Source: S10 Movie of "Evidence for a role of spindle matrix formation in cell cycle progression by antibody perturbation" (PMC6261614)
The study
The authors film fluorescently tagged proteins in live syncytial Drosophila embryos, where many nuclei share one cytoplasm and divide. They ask how cell cycle proteins relate to the spindle matrix, a proposed membrane-less protein assembly around the microtubule spindle, and compare untreated embryos with embryos injected with colchicine or with an antibody against the matrix protein Chromator.

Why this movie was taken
It is the colchicine condition for the small GTPase Ran. The embryo expresses Ran-Venus (green; reports Ran) and Tubulin-mCherry (red; reports tubulin, whether free or in microtubules). Colchicine was injected to depolymerise microtubules. Confocal time-lapse, 63x objective. Three panels show the same field: left, merge; middle, green channel; right, red channel. The printed clock runs from 0 to 9 min 48 s over 195 frames, about 3 s apart. No scale bar is given, and whether frames are single planes or projections is not stated for this movie.

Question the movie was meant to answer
Where are Ran and tubulin over time in an embryo treated with colchicine, and does either distribution change?

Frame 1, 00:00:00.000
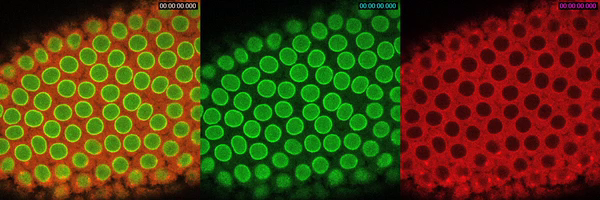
The syncytial embryo holds its nuclei in one shared cytoplasm, dividing nearly in step without membranes between them. Ran normally shuttles through nuclear pores: its exchange factor RCC1 sits on chromatin and keeps nuclear Ran GTP-bound, while RanGAP in the cytoplasm promotes GTP hydrolysis, and this gradient drives nuclear transport. In mitosis, Ran-GTP near chromosomes releases spindle assembly factors from importins. Colchicine binds tubulin dimers and blocks their polymerisation, so the experiment can ask whether Ran and free tubulin still gather around the chromosomes when no microtubules can hold them there.

The nuclei are now in interphase or early prophase, with closed envelopes. Ran fills the round nuclei and is strongest at their rims, probably through transport complexes docked at the pores, and is scarce in the cytoplasm. Tubulin does the reverse: it is kept out of every nucleus, as expected for a dimer of about 100 kDa that intact pores exclude, and spreads almost evenly between them. No clear asters or fibres appear, consistent with depolymerised microtubules, although this frame has no untreated comparison. A few brighter tubulin spots near the embryo's curved margins, where the optical section cuts closer to the surface, may be centrosomal tubulin or remnants of microtubules.

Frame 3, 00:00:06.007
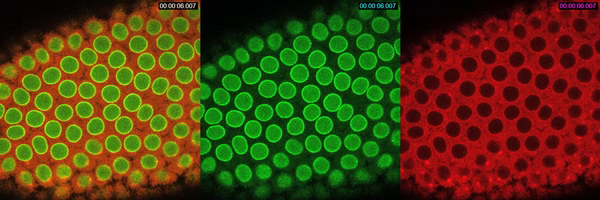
The nuclei hold their compartments steady over these six seconds: every nucleus keeps its Ran-filled interior and brighter Ran rim, and tubulin stays excluded from the same round areas. From other systems, individual Ran molecules cross pores within seconds, so an unchanged pattern probably reflects a balance, with import of Ran-GDP by NTF2 matching the export of Ran-GTP with its transport receptors, rather than Ran being fixed in place. Tubulin's sharp exclusion shows that no envelope has yet become permeable to it, so the embryo has not reached the stage at which Ran and tubulin could meet around the chromosomes. The bright tubulin spots beside nuclei near the embryo's margin also persist in place, which favours stable structures such as centrosomes over chance fluctuations of free tubulin, though it does not identify them.

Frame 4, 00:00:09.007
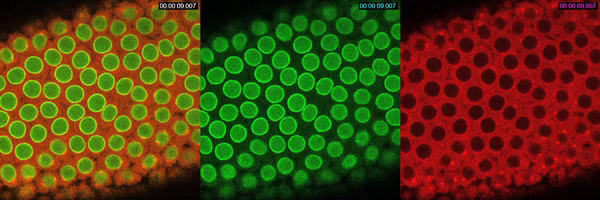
The nuclei show no change in compartment state over these three seconds. Ran still fills each nucleus and marks its rim, while tubulin stays sharply excluded, so the envelopes are still keeping tubulin out and mitotic entry has not reached the point of permeability. The whole nuclear array has moved sideways together by more than a nuclear diameter, with the same neighbours and spacing kept. A step this abrupt and uniform is best explained by a repositioned stage or a slip of the whole embryo, not nuclear migration. Cytoplasmic flow in these embryos typically takes many seconds to minutes and shifts nuclei unequally, so it is a poor fit.

The brighter tubulin spots beside marginal nuclei moved with the array. That supports their belonging to the embryo, but it does not settle whether they are centrosomal tubulin or microtubule remnants.

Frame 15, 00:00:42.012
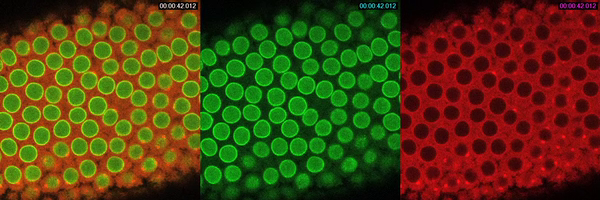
The nuclei remain closed and import-competent over these 33 seconds: Ran still fills them and marks their rims, and tubulin stays out, so mitotic entry has not yet made the envelopes permeable.

What changes is nuclear position. A few nuclei, mainly toward the embryo's curved sides, gradually lose their sharp Ran rim and dim, and their tubulin-free areas turn paler and less distinct, while close neighbours stay crisp. Both signals changing together suggests that these nuclei are leaving the optical section, not exporting Ran. The array also creeps unequally, with nuclei near one margin moving further than those opposite, which fits slow cytoplasmic flow or cortical contraction better than another stage slip.

Small tubulin spots are now more apparent between some interior nuclei. In these embryos centrosomes normally sit on the surface side of nuclei, so a slightly shallower section could expose them. Lost microtubule anchorage may be loosening the nuclei, but focus drift over the curved surface is an equally good explanation.

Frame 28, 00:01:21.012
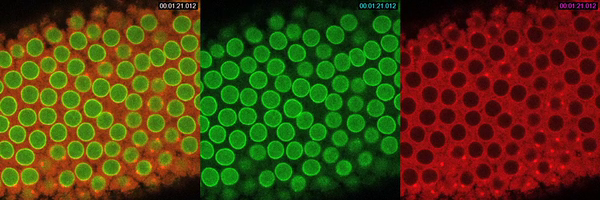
The nuclei remain in a pre-permeability state: Ran still fills them and marks the rims of those cut through the middle, and tubulin is kept out, with no sign of either crossing an envelope.

The nuclei are, however, settling at different depths. Several in the interior gradually become smaller, dimmer and rimless in Ran and paler as tubulin voids, while immediate neighbours stay large and crisp. Focus drift over a smooth curved surface should affect neighbours alike, so it now looks a less complete explanation than I suggested earlier. Tubulin spots show best beside these dimmer nuclei, as expected if the section grazes their surface-facing caps, where centrosomes lie. Those nuclei have probably sunk slightly, perhaps because colchicine removed the microtubules that help hold them at the cortex, though this movie has no untreated comparison.

The array keeps creeping slowly, by about a third of a nuclear diameter. The movement is fairly even from side to side, with individual nuclei covering roughly 0.3 to 0.4 of a diameter, so most of it is shared by the layer or the whole embryo.

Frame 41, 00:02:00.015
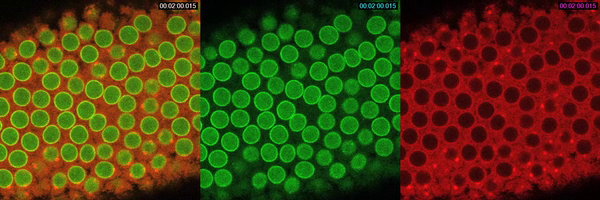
The nuclei still hold both compartments closed over these 39 seconds. Ran fills them and marks the rims of those cut through the middle, and tubulin does not enter, so nothing yet shows how the two would behave once the envelopes become permeable.

The clearest new evidence concerns the tubulin spots. One interior nucleus near the lower margin becomes a paler tubulin void, and it now has a spot on each of two roughly opposite sides. That pairing is what duplicated, separated centrosomes would produce, so it strengthens that identification over random microtubule remnants. Their compact shape, without visible asters, fits pericentriolar material still concentrating tubulin despite colchicine, although short drug-resistant microtubules cannot be excluded. The separation probably predates the movie, since it normally depends partly on microtubules.

The array drifts gradually by about 0.4 of a nuclear diameter, about as evenly as in the previous interval, with neighbours largely preserved. Nuclei are therefore being carried together, by slow cortical or cytoplasmic movement or by drift of the whole embryo.

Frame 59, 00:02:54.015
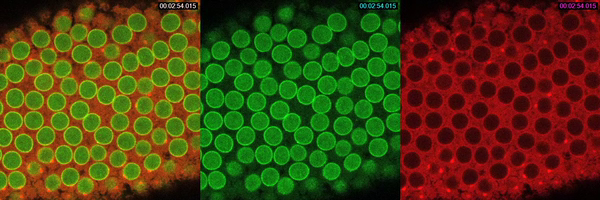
One nucleus briefly loses its tubulin barrier while the rest of the array stays closed. From about 2:10 this interior nucleus, near one side, fills evenly with a low level of tubulin, about a quarter of the way from its neighbours' level to that of the cytoplasm by 2:54. It keeps its full diameter, a clear Ran rim and an unchanged amount of Ran, so depth explains this poorly. A small local rupture or leaky pores is more likely. Its neighbours stay dark, so this is not the start of synchronous mitotic entry, and Ran is probably held by active import or nuclear binding.

Many nuclei also enlarge. Those cut through their middles throughout have widened by about a tenth since the first seconds, mostly in the last minute and a half, as expected if interphase import is swelling them. Several that had looked small and pale become fuller in Ran and darker in tubulin, while some spots beside them fade, so the section now passes nearer their middles. Growth, a small depth shift, or both would explain this recovery, which weakens my suggestion that individual nuclei were sinking. The array meanwhile drifts about a third of a nuclear diameter, keeping its neighbours.

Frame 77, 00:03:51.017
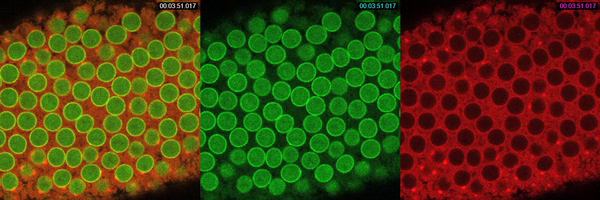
The nuclei remain closed for another 57 seconds, with one exception. Ran fills each nucleus and outlines those cut through the middle, and tubulin stays excluded from nearly all of them, so nearly four minutes into the recording the Ran gradient and the tubulin barrier are intact across the array. Microtubules are not needed for either, since transport and the pore size limit depend on the envelope and on Ran's regulators.

The exception is the nucleus that admitted some tubulin earlier. It stops filling well below the cytoplasmic level and then darkens slightly, while its Ran and Ran rim persist. A persistent open hole should let dimers equilibrate, so the leak has probably resealed. Any clearing would then need active removal: in plant and animal cells tubulin carries export signals and leaves nuclei through exportin 1 (PMC6451007), a route that itself depends on Ran-GTP.

Tubulin also forms a faint brighter ring just outside many nuclei, already present at the start of this interval. It may be cytoplasm less crowded with organelles, or tubulin near the envelope. The array drifts by about a third of a nuclear diameter, and a few nuclei near the lower margin and on one side stay small and pale with spots beside them, so staggered depth persists.

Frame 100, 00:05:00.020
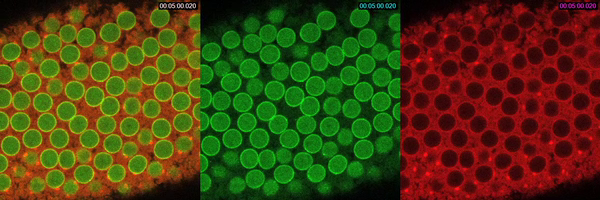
The nuclei still maintain both barriers after five minutes, and the one that leaked is recovering. Ran fills the nuclei and outlines those cut through the middle, and tubulin stays outside. The leaky nucleus loses more than half of its extra tubulin by 5:00 without losing Ran, as expected if its envelope has resealed and dimers are being exported again. No synchronous entry has begun, so the question of whether Ran and tubulin gather around chromosomes without microtubules is still open.

Individual nuclei also shift in depth in different directions. Several interior nuclei gradually become smaller, dimmer in Ran and paler as tubulin voids, while at least one nearby nucleus becomes a fuller, darker void with a crisper Ran rim. A uniform focus shift alone cannot easily produce both, so my earlier retreat from individual nuclear movement went too far. Tilt, local bending of the cortex, or crowding among enlarged nuclei could also contribute.

Tubulin spots become clearer beside the paling nuclei. The nucleus near the lower margin that had a spot on each of two sides at 2:00 has them again, adding to the evidence for separated centrosomes. They show no clear asters. The array meanwhile drifts about a third of a nuclear diameter with its neighbours preserved.

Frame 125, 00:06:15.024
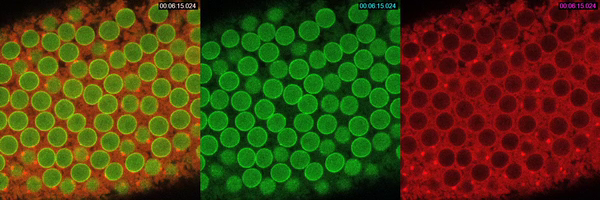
The nuclear envelopes are probably beginning to let tubulin through together, the first sign of mitotic entry in this movie. In the last 10 to 15 seconds, several full-sized nuclei become paler tubulin voids while keeping their diameter and Ran outline. Sinking or focus drift should shrink and blur them, so depth explains this poorly. Unlike the single leak earlier, many nuclei now change almost at once, although some immediate neighbours are still dark. The nucleus that leaked had returned close to its neighbours' level before this began, which supports resealing.

In Drosophila embryos, mitosis is semi-open: pore complexes come apart, probably through mitotic kinase phosphorylation, while much of the membrane persists. Leaking pores would admit free tubulin dimers and still leave a nuclear outline. Nuclear tubulin remains below cytoplasmic levels, so the frames show a weakening barrier, not yet enrichment around chromosomes.

Ran does not visibly escape. It still fills these nuclei, perhaps because binding to chromatin or other nuclear partners retains it. The tubulin spots persist without clear asters, and the drift of the array has nearly stopped.

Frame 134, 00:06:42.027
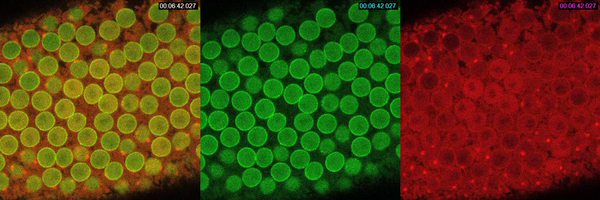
The envelopes are now clearly permeable to tubulin, which confirms the entry I called probable. A nucleus typically goes from dark void to near-cytoplasmic tubulin within about 20 to 30 seconds. Entry spreads as a wave, with interior nuclei leading and some near one side and the lower margin still dark or only partly filled. That fits a travelling wave of Cdk1 activation, known from other syncytial embryos.

The surrounding cytoplasm loses tubulin meanwhile, dimming by roughly a tenth to a sixth, so the nuclei are probably drawing on a shared pool. In the last few seconds the leading nuclei become brighter in tubulin than the cytoplasm around them. Diffusion alone should only equalise free dimers, so something inside probably binds or retains them, as a spindle matrix would. Nuclear space free of organelles could also hold more tubulin, and short drug-resistant microtubules are not excluded, though no fibres appear. A darker centre in these nuclei is probably condensed chromosomes excluding tubulin.

Ran stays nuclear throughout, its rim still visible, so tubulin joins it without Ran visibly dispersing. The compact tubulin spots persist outside.

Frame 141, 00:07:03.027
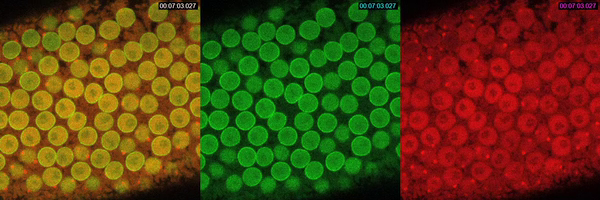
The nuclear regions now concentrate tubulin above the cytoplasm across most of the array. The interior nuclei lead, brightening fastest over about 15 seconds and then slowing, as expected if a pool of binding sites or partition space approaches balance. The followers repeat the sequence, and the late nuclei on one side lose their dark voids only near the end. The wave therefore carries enrichment as well as permeability.

Each accumulation fills the former nuclear space, stops at its edge and shows no fibres, so microtubules seem unnecessary for it. Retention by a matrix-like assembly is plausible, but organelle-free volume, perhaps enclosed by remaining membrane, could contribute.

Tubulin avoids a sharper, irregular centre, probably condensed chromosomes. Ran persists there and throughout the nuclear region, with its rim still visible, so tubulin joins Ran without Ran visibly dispersing. The faint tubulin ring outside nuclei gives way to a darker border, perhaps membrane or organelles around the nuclear space.

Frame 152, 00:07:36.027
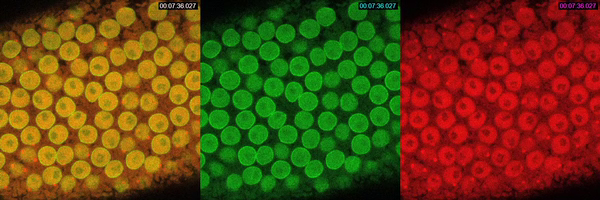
The nuclear regions now hold more tubulin than the cytoplasm across almost the whole array, about 1.6 to 1.7 times in nuclei cut through the middle, so the wave has nearly finished. This matches the roughly 1.6-fold concentration reported for free tubulin in Drosophila embryos (PMC11222656). The late nuclei on one side pass from dark voids to about cytoplasmic level and then edge above it, while the interior leaders rise little in the last 10 to 15 seconds. A level that slows but does not yet fall back favours a balance of free and retained tubulin over a passing influx. No spindle or fibres form, and the excess still ends at the nuclear edge.

The tubulin-poor centres become more distinct and often sit off-centre. Condensing chromosomes are probably clustering there, with no spindle to align them. Ran is about a tenth weaker over them than around them, so it is only mildly reduced there.

Ran's rim weakens markedly. Its excess over the nuclear interior is down to about a third of its level before entry, partly because Ran inside brightens. Pore-docked transport complexes may be dispersing and releasing some Ran inward. Some tubulin spots persist outside without asters, so the new pool does not visibly gather toward centrosomes.

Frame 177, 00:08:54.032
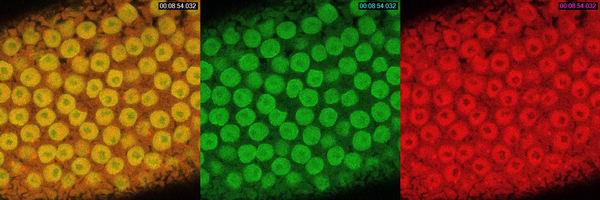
The nuclear regions lose the last of their Ran rim yet keep Ran and tubulin concentrated inside, so retention outlasts the visible boundary. The remaining third of the rim signal fades by about 8:25. That fits pore complexes and their docked transport complexes dispersing, and means Ran's persistence is unlikely to depend on the rim population.

Retention is not complete. Cytoplasmic Ran brightens by about a fifth, so its nuclear excess falls from about 2.7-fold to 2.3-fold, probably as some Ran escapes through the opened envelope. Tubulin inside the nuclear regions holds steady while the cytoplasm recovers, so its excess falls from about 1.7-fold to 1.4-fold and its outer edge softens. The recovery may reflect tubulin re-equilibrating from deeper cytoplasm, though a changing focus could contribute.

From about the middle of the interval, smooth circles become angular or dented in several nuclei, and their typical diameter falls by about 7%. The lamina or remaining envelope is probably losing stiffness, so surrounding cytoplasm can deform it. No spindle forms to pull on it. Compact, tubulin-poor chromosome clusters persist, with Ran slightly weaker over them. The tubulin spots outside become fainter. A matrix-like assembly could hold both proteins, but persistent membranes remain an alternative.

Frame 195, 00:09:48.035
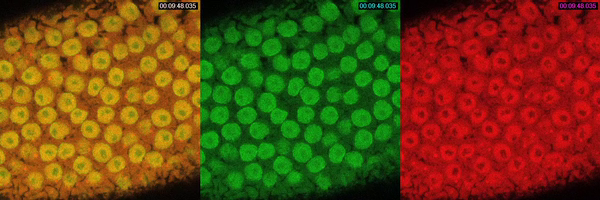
The nuclear regions remain in a spindle-free mitotic state: Ran and tubulin stay concentrated together for another 54 seconds, with no chromosome separation. Both excesses decline slowly, Ran from about 2.3 to 2.1 times the cytoplasm and tubulin from about 1.4 to 1.3 times, mainly because the cytoplasm brightens, so the pools are exchanging and not sealed. In other systems unattached kinetochores keep the spindle checkpoint active, which would be expected here. The movie cannot show an arrest, however. It ends about three and a half minutes after tubulin entry began, roughly when the study's untreated embryo is only starting anaphase.

Ran, now almost without a rim, leaves a fairly even signal with a slightly weaker centre over many chromosome clusters. Tubulin remains as a broad, soft-edged zone around them, without fibres, and the spots outside are now few and faint. Retention of both therefore needs neither a visible Ran rim nor visible microtubules, as a spindle matrix would predict, but residual membranes could still confine them.

One angular, dented nucleus rounds up within about 20 seconds, while a notched neighbour stays notched. Some boundaries, or their contents, can therefore still recover shape, although a changing optical section could contribute.

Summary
The nuclei share one cytoplasm, and for the first six minutes their envelopes kept two compartments apart: Ran filled each nucleus and marked its rim, while tubulin was shut out. Nuclei cut through the middle widened by about a tenth in the first three minutes. One interior nucleus was an exception: it admitted some tubulin from about 2:10, kept its Ran, and had nearly cleared the tubulin by 5:00 to 5:50, probably a leak that resealed. Focus shifts, depth differences and drift changed the view, but not this state. From about 6:05 the envelopes began to admit tubulin together, first in interior nuclei. By 6:42 the leaders held more tubulin than the cytoplasm, which had dimmed, and by about 7:36 nearly the whole array did, as expected if mitotic entry spreads as a wave. Tubulin surrounded darker centres, probably condensed chromosomes, without forming fibres or a spindle. Ran's rim lost about two thirds of its excess by 7:36 and was almost gone by 8:25; nuclei then became dented and slightly smaller. Both proteins stayed concentrated to 9:48, but their excess over the cytoplasm declined. No chromosome separation was seen, though the record is too short to show an arrest.

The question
The movie answers the localisation question clearly. Ran is nuclear throughout: it fills nuclei with a bright rim at 0:00, 1:21 and 3:51, keeps a weaker rim at 7:03, and loses it by about 8:25 while remaining enriched. Some Ran is released: its excess falls from about 2.7-fold at 7:36 to 2.1-fold at 9:48 as cytoplasmic Ran rises, and the study's untreated embryo (S9) shows a similar fall. Tubulin changes from exclusion (0:00 to 3:51) to enrichment around the chromosomes, peaking near 1.6 to 1.7 times the cytoplasm at 7:36 and falling to about 1.3 times at 9:48. Both therefore co-accumulate without a visible spindle; in S9 spindles fill the same regions.

The movie only partly answers why. In the study's other colchicine movie (S18), injected 70 kDa dextran enters and surrounds the chromosome clusters but settles only about 1.1 times above the cytoplasm, and an ER marker still outlines the nuclear regions. Organelle-free volume thus probably gives part of the excess, and tubulin seems to exceed it, as binding to a spindle matrix would predict. That comparison uses different embryos and probes, and in C. elegans oocytes an inert protein the size of tubulin also concentrates, with volume exclusion judged sufficient (PMC11222656). Residual membrane and short drug-resistant microtubules also remain possible.

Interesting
1. Tubulin enters well before Ran's rim disappears. From half-filling to loss of the rim takes about 1 min 45 s here but about half a minute in S9. Pores may lose their size barrier before the structures that hold rim Ran disperse, and microtubules may speed that dispersal. I am confident of the order, less of the cause, with one embryo each. Filming tagged inner and scaffold nucleoporins with and without colchicine, beside dextrans of graded size, would test it.

2. One nucleus leaks and recovers minutes before mitosis. Ran stays while tubulin enters and is later removed, so import and export probably keep working. Confidence is moderate: it is a single nucleus, and colchicine or injection could have caused it. Inhibiting exportin 1, or laser-puncturing single nuclei while filming tubulin and an inert dextran, would separate resealing from export.

3. Compact tubulin spots sit beside nuclei despite colchicine, sometimes on two opposite sides, and become fewer and fainter after entry. Centrosomes may concentrate dimers without asters and lose them as nuclei draw on the pool, although the brighter surroundings also hide spots. Centrosome identity is likely; the absence of microtubules is uncertain. Co-imaging Centrosomin and EB1, plus photobleaching of the spots, would help.

4. Nuclear regions become angular or dented around 8:00, and one rounds up again within about 20 seconds. A weakened lamina, or contents with their own elasticity or surface tension, could explain this. My confidence is low, because changing depth could mimic it. Z-stacks with lamin and membrane markers, then local laser cutting of residual membrane, would show whether membrane confines Ran and tubulin.

